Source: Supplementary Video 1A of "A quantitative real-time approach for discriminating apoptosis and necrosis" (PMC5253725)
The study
The authors make human U251 cancer cells (called neuroblastoma in the paper) that stably express a genetically encoded caspase sensor, and test whether live imaging can tell how individual drug-treated cells die.

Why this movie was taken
It belongs to the first part, with cells carrying only the sensor and no mitochondrial marker. The sensor is a soluble probe, ECFP joined to EYFP by a DEVD linker. Active caspases cut the linker; FRET is then lost, ECFP (donor, blue) rises and EYFP (acceptor) falls. The text links Video 1 to cells in glass-bottom plates given 5 µM valinomycin; the file itself does not name the drug, and a companion experiment used 2.5 mM H2O2, so the treatment is not fully certain. Single panel, apparently the merge of DIC (grey), ECFP and EYFP. The printed clock (h:min:s) runs from 0:00:41 to 17:00:40, with about 37 distinct images, so roughly half an hour apart. Scale bar 50 µm.

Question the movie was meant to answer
In each cell, do sensor colour, sensor brightness and cell shape change over time, and if so when and in what order?

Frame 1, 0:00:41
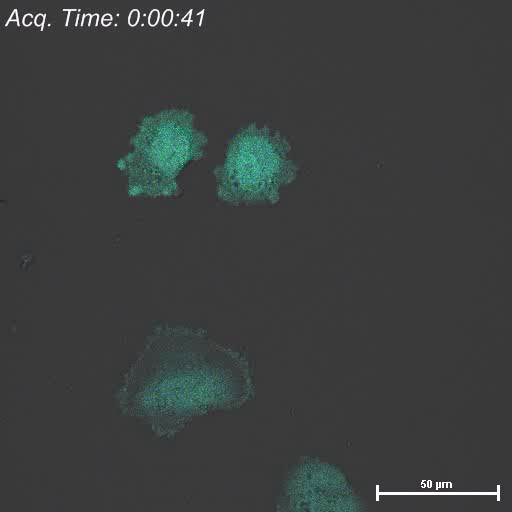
These human U251 tumour cells carry a soluble caspase sensor, ECFP tethered to EYFP by a DEVD peptide. While the linker is intact, excited ECFP passes energy to EYFP. Executioner caspases, mainly caspase-3 and -7, cut DEVD during apoptosis, so ECFP emission should rise as EYFP falls, while an intact plasma membrane still holds the fragments inside. In necrosis the membrane ruptures and the soluble probe should escape, so the cell would dim without first losing FRET. The likely challenge, valinomycin, carries K+ across membranes and is known to depolarise mitochondria, which can lead to either death.

At 41 seconds all four cells still retain the probe, so their plasma membranes are holding protein in. Both fluorophores contribute in a similar mix in every cell, which fits a largely uncut sensor, though a merge gives no FRET ratio. The flattest cell is well spread, with a thick, probe-rich centre, a thin, dim lamella and a ruffled margin. The two neighbouring cells are more compact and brighter, probably from greater thickness or expression. Their knobbly edges could be ruffles, incomplete spreading or early blebs; one image cannot decide. Small dark spots in their cytoplasm are probably vesicles or vacuoles that exclude the probe. I take this as the baseline.

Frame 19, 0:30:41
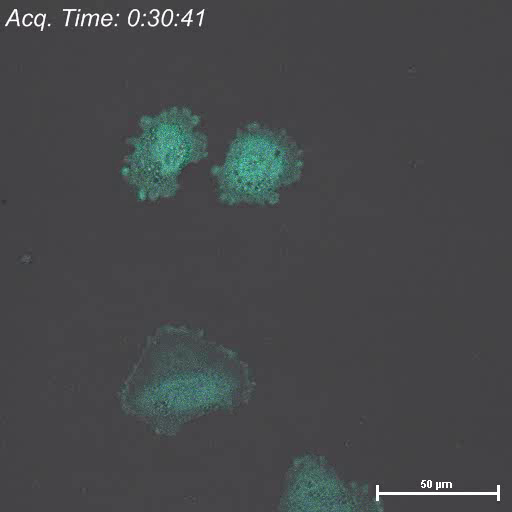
After half an hour, none of the four cells shows detectable caspase cleavage or membrane rupture: each keeps its probe, and the ECFP/EYFP mix looks much as it did at the start. The cell cortex is still active, though. In the two compact cells the margin has remodelled into more distinct, rounded knobs filled with probe. They could be blebs, which form when actomyosin pressure pushes membrane off a weakened cortex, or adhesive lobes and ruffles. Two bright knobs on one flank sit at nearly the same sites as half an hour earlier, which suits anchored lobes better, because blebs usually retract within minutes, although repeated blebbing at one site would look alike. With the sensor apparently uncut, caspase-cut ROCK1, the driver of apoptotic blebbing, need not be involved; ion or volume stress or ordinary tumour-cell protrusion is more likely.

Their cytoplasm also looks grainier, with more dark, probe-excluding spots, perhaps vesicles or swelling organelles, although a small focus shift could contribute. The flat cell keeps its spread lamella, while the cell cut off by the field edge has extended a knobbly lobe, so it can still protrude.

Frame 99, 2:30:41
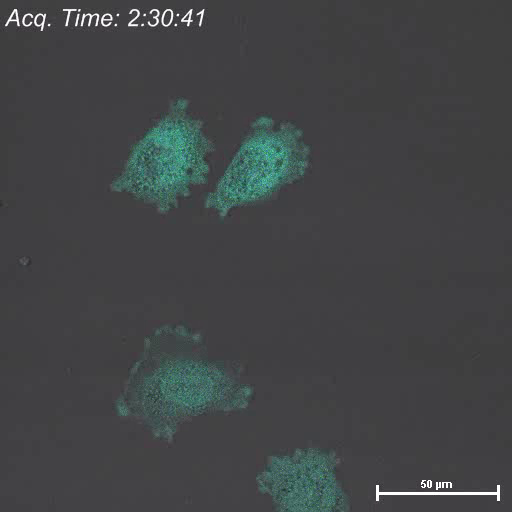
All four cells are reshaping themselves while their caspase sensor still looks uncut: the ECFP/EYFP mix shows no clear shift and the probe stays inside, so neither apoptotic cleavage nor membrane rupture is evident.

The two compact cells gradually elongate. One becomes teardrop-shaped, with a narrow tail and a broad, knobbly lamella at the opposite end, suggesting front-rear polarity, in which actin pushes one end while myosin pulls in the other. Several knobs stay at similar sites for an hour or more, including one that becomes part of the tail. Blebs usually retract within minutes, so this strengthens the case for adhesive lobes or ruffles, although repeated blebbing at one site would look alike.

The flat cell changes later and faster: in the last half hour its lamella pulls in along one flank, leaving a concave edge between probe-filled lobes, probably where adhesions still hold. This could be ordinary remodelling or early drug-induced contraction. Dark vacuole-like spots persist in the compact cells, and one gains a second prominent spot.

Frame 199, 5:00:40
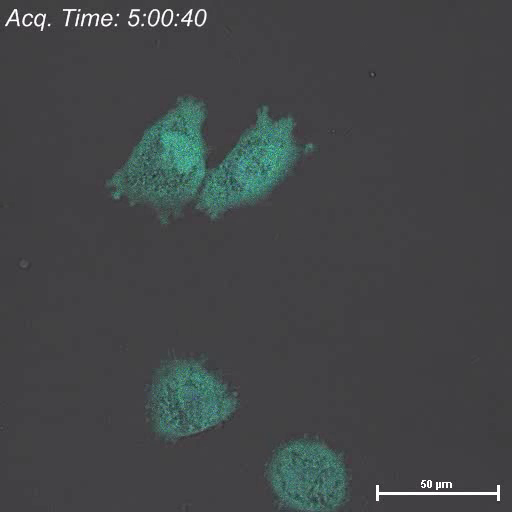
The two lower cells give up their spread shape while the compact pair stays attached, so the cells now respond differently. The flat cell first refills its concave flank with lamella by 3:00, so I now read that earlier pull-in as reversible remodelling. Between 3:30 and 4:00 both lower cells lose their lobes. The field-edge cell rounds up, while the flat cell keeps shrinking until 5:00; fine hairs at their margins are probably retraction fibres, left where adhesions hold. Falling adhesion or rising myosin tension could do this, perhaps through drug-induced ion or energy stress. Mitotic rounding is unlikely for the flat cell, whose nucleus remains outlined at 4:30.

The compact cells meet by about 3:30 and stay in contact, and the teardrop cell's narrow tail broadens. In its neighbour, a brighter, smoother oval, probably the nucleus, emerges beside vesicle-crowded cytoplasm that excludes probe.

All four retain probe without a clear ECFP/EYFP shift, so retraction precedes any detectable caspase cleavage or membrane rupture.

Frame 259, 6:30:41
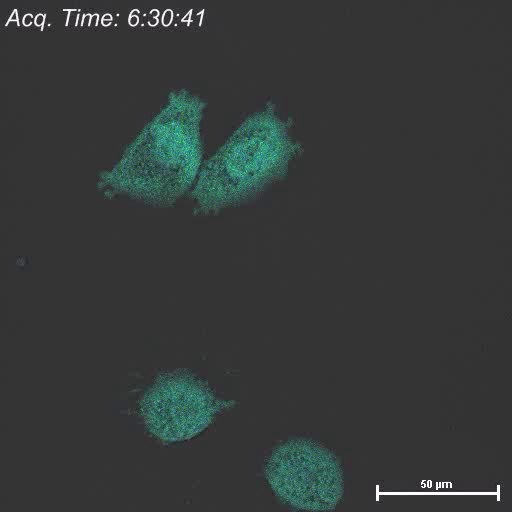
The flat cell keeps contracting, while the compact pair holds its attachment, so the split response continues. Its body draws in mainly during the first half hour and is nearly round by 6:30, with one thin, probe-filled tail. The tail's tip stays close to the old lobe site as the body pulls away, so it is probably a remnant held by a surviving adhesion rather than new protrusion; faint strands around the cell fit retraction fibres. The field-edge cell stays rounded without dividing for about 2.5 hours, which makes ordinary mitosis less likely, though not mitotic arrest.

The compact cells keep remodelling their knobs, and one loses a basal lobe between 6:00 and 6:30. The teardrop cell's nucleus becomes clearly outlined as an oval with darker spots, probably nucleoli, and shows no shrinkage or fragmentation.

All four still retain probe. The ECFP/EYFP mix shows no convincing shift, since the darker background at 6:30 exaggerates the colours. Rounding alone therefore still does not mark caspase-driven death.

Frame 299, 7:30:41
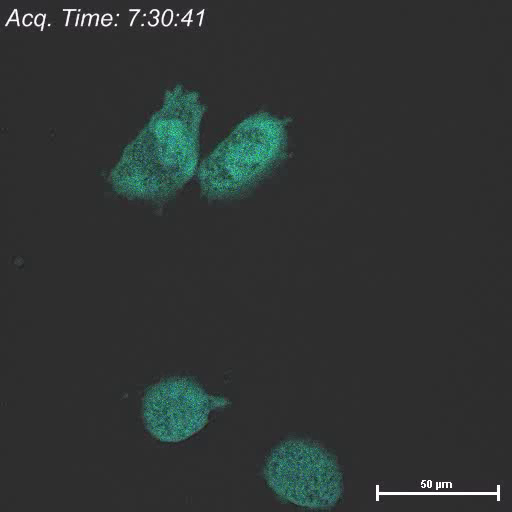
The compact pair now begins to retract as well, so the split from the lower cells may be partly one of timing. The teardrop cell starts by 7:00, losing a spike at its broad end, and by 7:30 most of its remaining knobs are gone and its outline is a smoother, smaller oval. Its neighbour draws in one basal corner mainly in the last half hour but keeps a fingered lobe at the opposite end, so adhesion is probably failing locally. The two still touch, over a shorter contact.

Both look brighter as they shrink, which fits the same probe packed into a thicker body; the ECFP/EYFP mix does not clearly shift. Their nuclei remain single and unfragmented.

The flat cell has become compact and smooth-edged by 7:00, and its strands fade, probably as retraction fibres detach or break; its tail persists, shorter by 7:30. The field-edge cell hardly changes. All four retain probe, so contraction still precedes any detectable cleavage or rupture.

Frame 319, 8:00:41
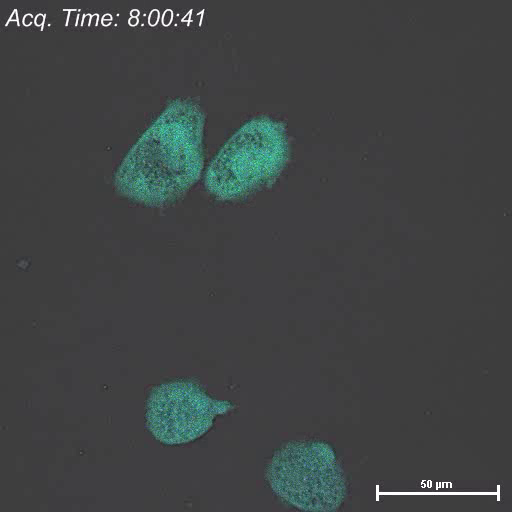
The compact pair continues to contract, and the neighbour of the teardrop cell now gives up the fingered lobe that had kept its hold at 7:30. That end shrinks to a blunt, faintly fringed tip and the cell's flanks become smooth and nearly straight, as expected if the last adhesions on that side fail and cortical tension takes up the slack. The teardrop cell loses its remaining spike and becomes a slightly smaller, smoother oval. The two are now barely touching, if at all.

In both, probe-excluding vesicles or swollen organelles sit crowded to one side of the nucleus. The nuclear outlines blur, probably because the bodies thicken or focus shifts; neither nucleus visibly fragments.

The flat cell keeps its tail, so that adhesion survives. The field-edge cell gains a smooth, probe-filled shoulder, probably an early broad bleb, and its body dims by about a fifth while its visible footprint stays the same. The other three cells hold their brightness in the same image, so this is not a display effect: the cell is probably either starting to leak or swelling in height and diluting its probe, both of which would fit failing volume control before necrosis.

No cell has emptied, and no clear caspase cleavage is evident at eight hours.

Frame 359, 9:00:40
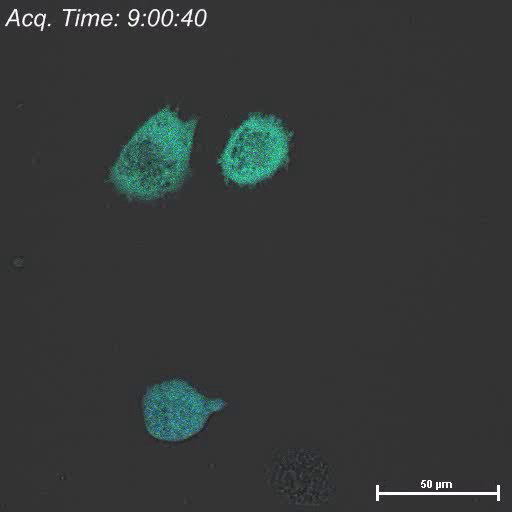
The field-edge cell loses its soluble probe between 8:30 and 9:00, the first probable membrane rupture. Its shoulder first enlarges into a smooth, probe-filled dome free of granules by 8:30, supporting a broad bleb where cytosol pushes membrane off the cortex, while its body dims further. By 9:00 only a dim, grainy remnant remains in place, so the cell did not simply detach. ECFP and EYFP decline by similar amounts before rupture, rather than one rising as the other falls. This favours necrosis, although cleavage within the last half hour could have been missed.

The flat cell takes another course: it keeps its probe and tail while its sensor shifts toward ECFP, slightly by 8:30 and clearly by 9:00. ECFP gains almost a fifth over the hour as EYFP slips, with no comparable change in the compact pair, so the background is not the cause. The ratio rendering of this same field (Supplementary Video 1B) shows the same onset. This is probably the first caspase cleavage of DEVD.

The teardrop cell separates from its neighbour by 8:30, then rounds up with short spikes, probably retraction fibres. The neighbour keeps a more angular form, but both lose about a sixth of their footprint in the hour, and both retain probe.

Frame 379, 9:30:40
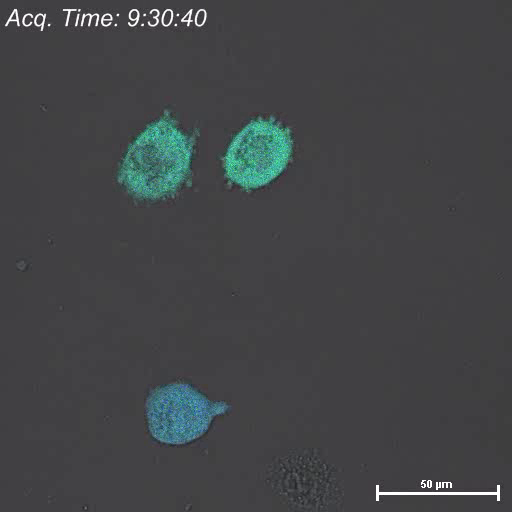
The flat cell continues its shift toward ECFP while keeping its probe and tail, so caspase cleavage of DEVD behind an intact membrane is now the better reading. The change grows in the same direction for a second interval and extends through the body, as expected for a soluble probe, while the compact pair in the same frame stays EYFP-rich. Cytosolic acidification could also dim EYFP, which is generally more acid-sensitive than ECFP, so cleavage is likely but not proven. Its contraction began hours earlier, and it shows no obvious blebbing or fragmentation now.

The neighbour of the teardrop cell contracts most: its forked end pulls in, leaving small knobs and strands near the former corner, probably retraction fibres, and its thicker body looks brighter. The teardrop cell becomes a smoother oval with fewer spikes. Neither shows a clear FRET change.

The field-edge remnant stays in place, granular and without probe, supporting lasting membrane rupture rather than a focus artefact.

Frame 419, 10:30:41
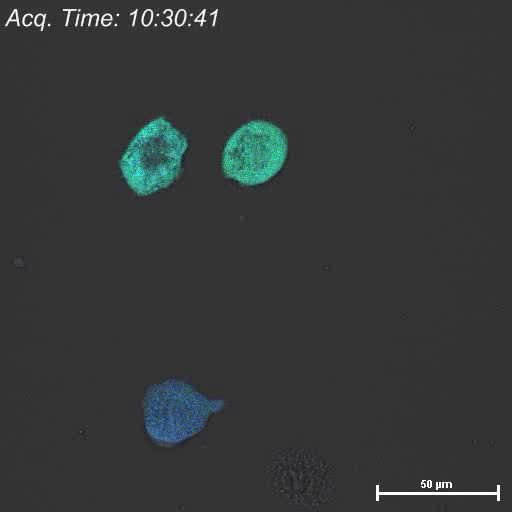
The flat cell carries its ECFP shift further at both 10:00 and 10:30. Its ECFP/EYFP ratio is now nearly three times its starting value, so progressive DEVD cleavage remains the best reading. ECFP peaks at about 10:00, roughly a third above its level before the shift, as expected of a donor released from FRET. By 10:30 it has slipped a little while EYFP keeps falling. The teardrop cell does not dim in the same image, so slow leakage may have begun, although body and tail are still filled. The cell's shape barely changes apart from a faint fringe at its base, so the sensor responds long after most contraction has finished.

The teardrop cell's neighbour loses its knobs and strands by 10:00, probably as retraction fibres detach or withdraw, and becomes smaller and angular. By 10:30 its centre excludes more probe, between brighter patches of cytoplasm, perhaps through vacuole crowding or organelle swelling. Its ratio also rises by 10:00 to about a fifth above that of the teardrop cell, and stays there at 10:30, but without a fall in total EYFP. This could be limited cleavage. Acidification, which YFP-based sensors report falsely (PMC8471286), or a change in ATP, which can alter CFP (PMC2974648), could also produce so small a shift.

The teardrop cell loses its spikes and becomes smooth while staying EYFP-rich, so rounding still precedes any visible cleavage there. The field-edge remnant stays empty of probe.

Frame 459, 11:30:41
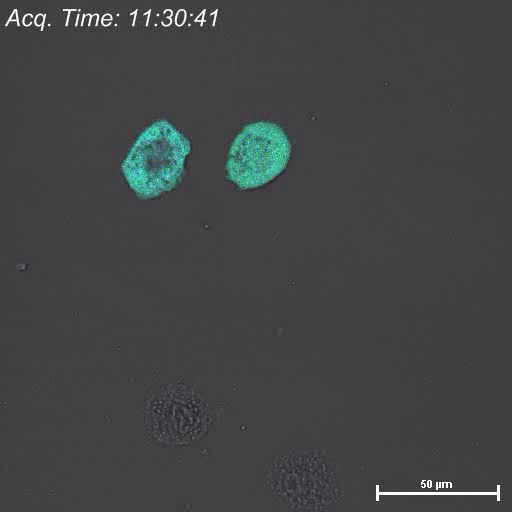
The flat cell loses its soluble probe between 11:00 and 11:30, so its plasma membrane has probably ruptured. At 11:00 the body and tail are still filled and ECFP-rich, although ECFP and EYFP have both slipped further in half an hour while the teardrop cell holds steady, so some slow leakage probably comes first. By 11:30 only a granular remnant stays in place, with a wrinkled centre that may be the collapsed nucleus; most of the probe therefore leaves abruptly. With the ECFP shift coming at least two hours earlier, the order fits apoptosis followed by secondary necrosis, as often happens in culture without phagocytes to clear dying cells. In other systems NINJ1 mediates such post-apoptotic lysis (PMC11829424), while gasdermin E is not always required (PMC12697764), but nothing here identifies the mechanism. The field-edge cell reached a similar end without such a shift, so the remnant alone would not tell the two deaths apart.

The compact pair keeps its probe and largely its shape. The dark centre of the teardrop cell's neighbour persists, supporting a real probe-excluding region. Its modest ECFP gain also persists without growing, unlike the steep course in the flat cell; any caspase activity there is limited, or the cytosol has changed in another way.

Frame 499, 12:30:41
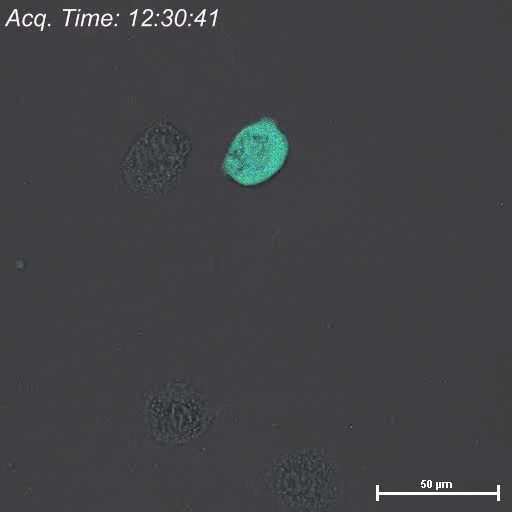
The teardrop cell's neighbour loses its soluble probe, and this time the loss is caught partway. At 12:00 it has pushed out a smooth, round, probe-filled bleb roughly 12 µm wide, while its whole body has lost more than half its brightness. The body has not swollen visibly in outline, so dilution is an unlikely full explanation and the membrane is probably already leaking. The dark centre has also evened out, perhaps as vacuoles or organelles collapse and their contents mix with cytosol. By 12:30 the bleb is gone and only a granular remnant stays in place.

The probe left at 12:00 still looks modestly richer in ECFP than the teardrop cell, in both bleb and body, so the earlier gain was not clearly reversed before emptying. It never approached the flat cell's shift. The sequence of blebbing, dimming and emptying matches the field-edge cell and favours necrosis, but limited caspase activity beforehand cannot be excluded.

The teardrop cell alone retains probe and stays EYFP-rich. It raises a small, blunt nub that grows by 12:30, possibly an early bleb.

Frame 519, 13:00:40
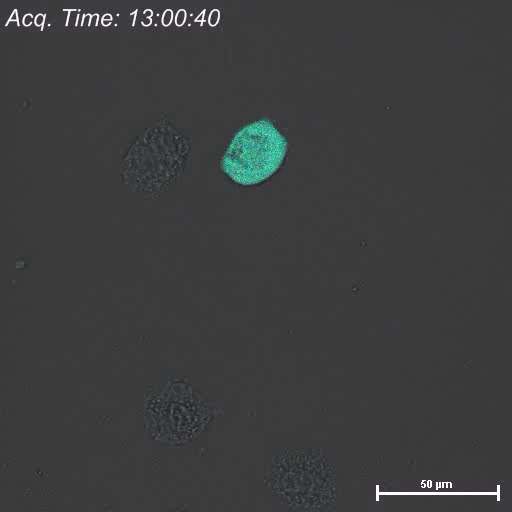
The teardrop cell, the only one still holding probe, stays intact for another half hour and does not go on to the blebbing and emptying that its neighbour showed. The blunt nub shrinks back towards the cell outline instead of inflating, and a slight corner appears on the adjacent flank. The cortex can therefore still reshape, and the nub was probably a small bleb or protrusion that was pulled back, not the start of rupture. One retraction does not show that the cell is healthy, since stressed cells can bleb and recover repeatedly.

Its sensor remains EYFP-rich, so no caspase cleavage is evident, and the dark probe-excluding vesicles or organelles stay clustered at the same end. Why it outlasts the others is unknown; cells in one dish often differ in their stress reserves.

The three remnants stay attached and empty of probe. Their altered granular texture is probably slow settling of debris or a focus change.

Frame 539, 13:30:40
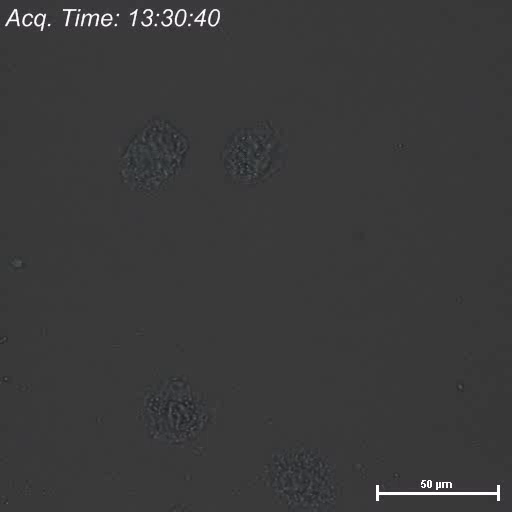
The teardrop cell, the last of the four to hold probe, loses it between 13:00 and 13:30, so its plasma membrane has probably ruptured too. A granular remnant stays attached in its place, probably organelles, nucleus and cytoskeleton too large or too well anchored to wash out, while the soluble sensor escapes.

Its sensor was still EYFP-rich at 13:00. The flat cell's ECFP shift preceded rupture by at least two hours, so a similar caspase course would probably have been seen here. That favours necrosis, though cleavage within this half hour could be missed. No inflated bleb is caught, but faint curved edges beside the remnant, on the side of the earlier nub and corner, may be collapsed bleb membrane. I was too quick to separate that nub from rupture: its retraction was at best a brief recovery.

All four cells have now emptied. Only the flat cell showed a large shift first; the teardrop cell's neighbour showed a small one, and the teardrop cell none.

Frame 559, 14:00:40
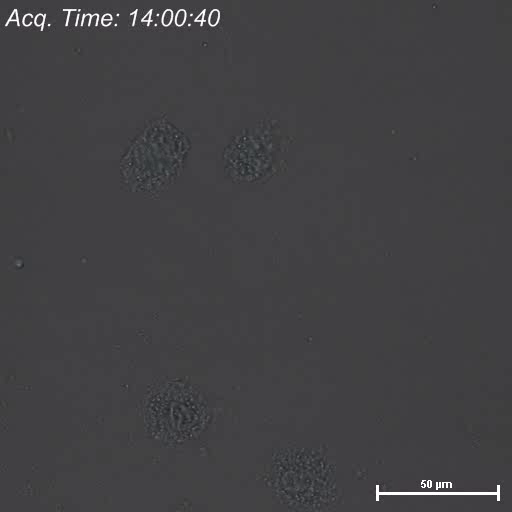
The four emptied cells stay dead and attached, and none refills with soluble probe, which supports lasting membrane rupture in the teardrop cell as well. Its remnant is the one that still changes a little: the faint curved edges along its flank at 13:30 break up into scattered grains by 14:00, and its outline becomes more angular. If those edges were collapsed bleb membrane, they are probably vesiculating or coming away now that no cortex or internal pressure supports them, though focus and compression make such thin structures unreliable.

All four remnants keep a weak signal, a few percent of that in a filled cell and somewhat stronger in the centres of the compact pair. It could be probe trapped among nuclear or organelle debris, or autofluorescence, so it should not be read as late caspase cleavage. The flat cell's wrinkled centre, perhaps its collapsed nucleus, also persists. The field-edge remnant is essentially unchanged.

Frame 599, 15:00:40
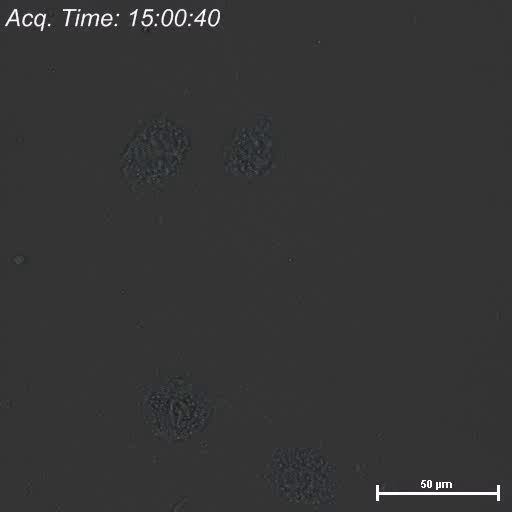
The four dead cells undergo no clear further change in this hour: their remnants stay attached in the same places, and none regains soluble probe. With their membranes ruptured and no visible movement or reshaping, there is no sign of the active contraction seen earlier. What remains is probably insoluble or anchored material, such as cytoskeleton, organelles and nuclear debris, held to the glass by residual adhesions.

The flat cell keeps its wrinkled centre, probably the collapsed nucleus, so this structure has lasted more than three hours after rupture. All four remnants retain their weak signal, still strongest in the compact pair. It looks patchier at 15:00, but the darker, coarser image prevents reading this as probe loss or a FRET change. The loose grains beside the teardrop remnant also become hard to see, so whether that possible bleb debris has dispersed remains unclear. These late remnants still cannot distinguish the flat cell's probable apoptosis from the others' probable necrosis.

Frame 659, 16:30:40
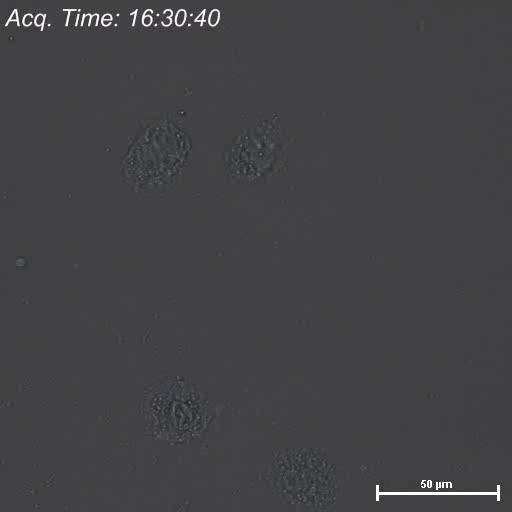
The four dead cells stay inert for another hour and a half. Their remnants remain attached where they died, none regains soluble probe, and none contracts, blebs or moves, as expected once ruptured membranes can no longer hold the ion gradients and ATP that active shape change needs. Their outlines also persist without obvious loss of material, so whatever is anchored to the glass, probably cytoskeleton, organelles and nuclear debris, breaks down slowly if at all.

The flat cell's wrinkled centre, probably its collapsed nucleus, is still a single structure five hours after rupture. All four remnants keep a weak signal at 16:30, strongest in the compact pair, so the patchiness at 15:00 was not complete loss; the paler image prevents reading it as a FRET change. Faint fringe material is visible again beside the smaller remnant of that pair, so the debris hidden at 15:00 had probably not dispersed.

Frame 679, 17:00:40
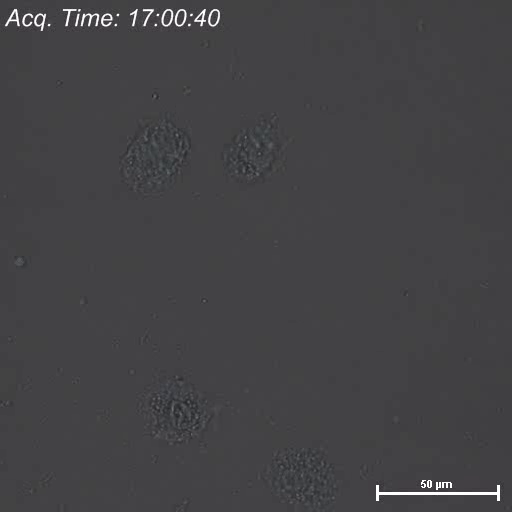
The four dead cells do not visibly change in this last half hour: their remnants stay attached, none regains soluble probe or moves, and the flat cell's wrinkled centre, probably its collapsed nucleus, persists. All four remnants keep a weak signal. The residue therefore looks stable, and only loose particles around it shift.

Across the whole movie, all four cells complete most of their retraction before any sensor response, so shape change reports stress but does not identify the death route. Only the flat cell shifts strongly toward ECFP while still holding probe, from about 8:30–9:00, and then empties by 11:30, which fits caspase cleavage followed by secondary necrosis. The field-edge cell and the teardrop cell empty by 9:00 and 13:30 without a convincing shift, favouring necrosis, although cleavage between the half-hourly images could be missed. The teardrop cell's neighbour empties by 12:30 after a small ECFP gain that appears at 10:00 and never grows; necrosis is still the better reading, but limited caspase activity is possible. Neighbours under one treatment thus probably died by different routes, which their similar remnants no longer clearly reveal.

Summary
These U251 cells carry a soluble ECFP–DEVD–EYFP probe. Executioner caspases cut it, which ends FRET and favours ECFP, while an intact plasma membrane keeps the probe inside, so its loss reports rupture. For about three hours all four cells remodel lobes and lamellae with no clear change in the sensor. The lower two retract from 3:30–4:00. The compact pair follows from about 7:00, probably as adhesion fails or cortical tension wins. The field-edge cell bulges and dims at 8:00–8:30 and empties by 9:00 without a convincing ECFP shift. The flat cell shifts toward ECFP from about 8:30–9:00, its ratio rising about threefold by 11:00, and empties by 11:30, which fits apoptosis followed by secondary necrosis. The teardrop cell's neighbour gains a little ECFP at 10:00, holds there, blebs and dims at 12:00, then empties by 12:30. The teardrop cell empties by 13:30 with no shift. Necrosis is favoured for these last two, less firmly for the neighbour. Granular remnants stay attached to 17:00, all with a weak residual signal.

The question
The movie answers most of it. Shape changes first in every cell: most retraction precedes any clear sensor change in that cell. Brightness often rises during contraction, as a steady total of probe is packed into a smaller outline, and later collapses. The ECFP/EYFP mix shifts strongly only in the flat cell, with probe still retained: compare 6:30 and 10:30. ECFP rises by about a third as EYFP falls, and the ratio rendering of the same field (Supplementary Video 1B) agrees. The neighbour's ratio rises by only about a fifth, at 10:00. The cells lose probe at 9:00, 11:30, 12:30 and 13:30, so the order is clear to within about half an hour. The death routes are less certain, because acidification or ATP loss can also move a CFP–YFP ratio, brief cleavage could fall between images, and there is no independent caspase or membrane marker.

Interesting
1. The two cells that round first, the field-edge cell and then the flat cell, also empty first, but the compact pair breaks the order: the teardrop cell rounds by 9:00 and empties last, while its neighbour is compact only by 10:00 and empties an hour before it. The delay from compaction to emptying runs from about two and a half to five or six hours. Rounding may mark a shared energy or ion failure without setting the time of rupture. Confidence is low with four cells. Track many cells with ATP and K+ sensors, with and without caspase inhibition.

2. Two cells push out a smooth, probe-filled bulge and dim before emptying: the field-edge cell loses about a quarter of its brightness over an hour, and the neighbour more than half in half an hour. Blebs may be where the membrane fails, or may follow leakage or swelling. The sequence is fairly sure, its cause is not. Image each minute with a membrane dye and propidium iodide, and block myosin or NINJ1.

3. The neighbour's small, sustained ECFP gain lies between the flat cell's steep shift and the teardrop cell's flat trace. It may be caspase activation that stalls as energy fails, giving a mixed death, or only a change in pH or ATP. The gain is fairly sure, its meaning is not. Repeat with an uncleavable linker, a caspase inhibitor and a pH sensor.

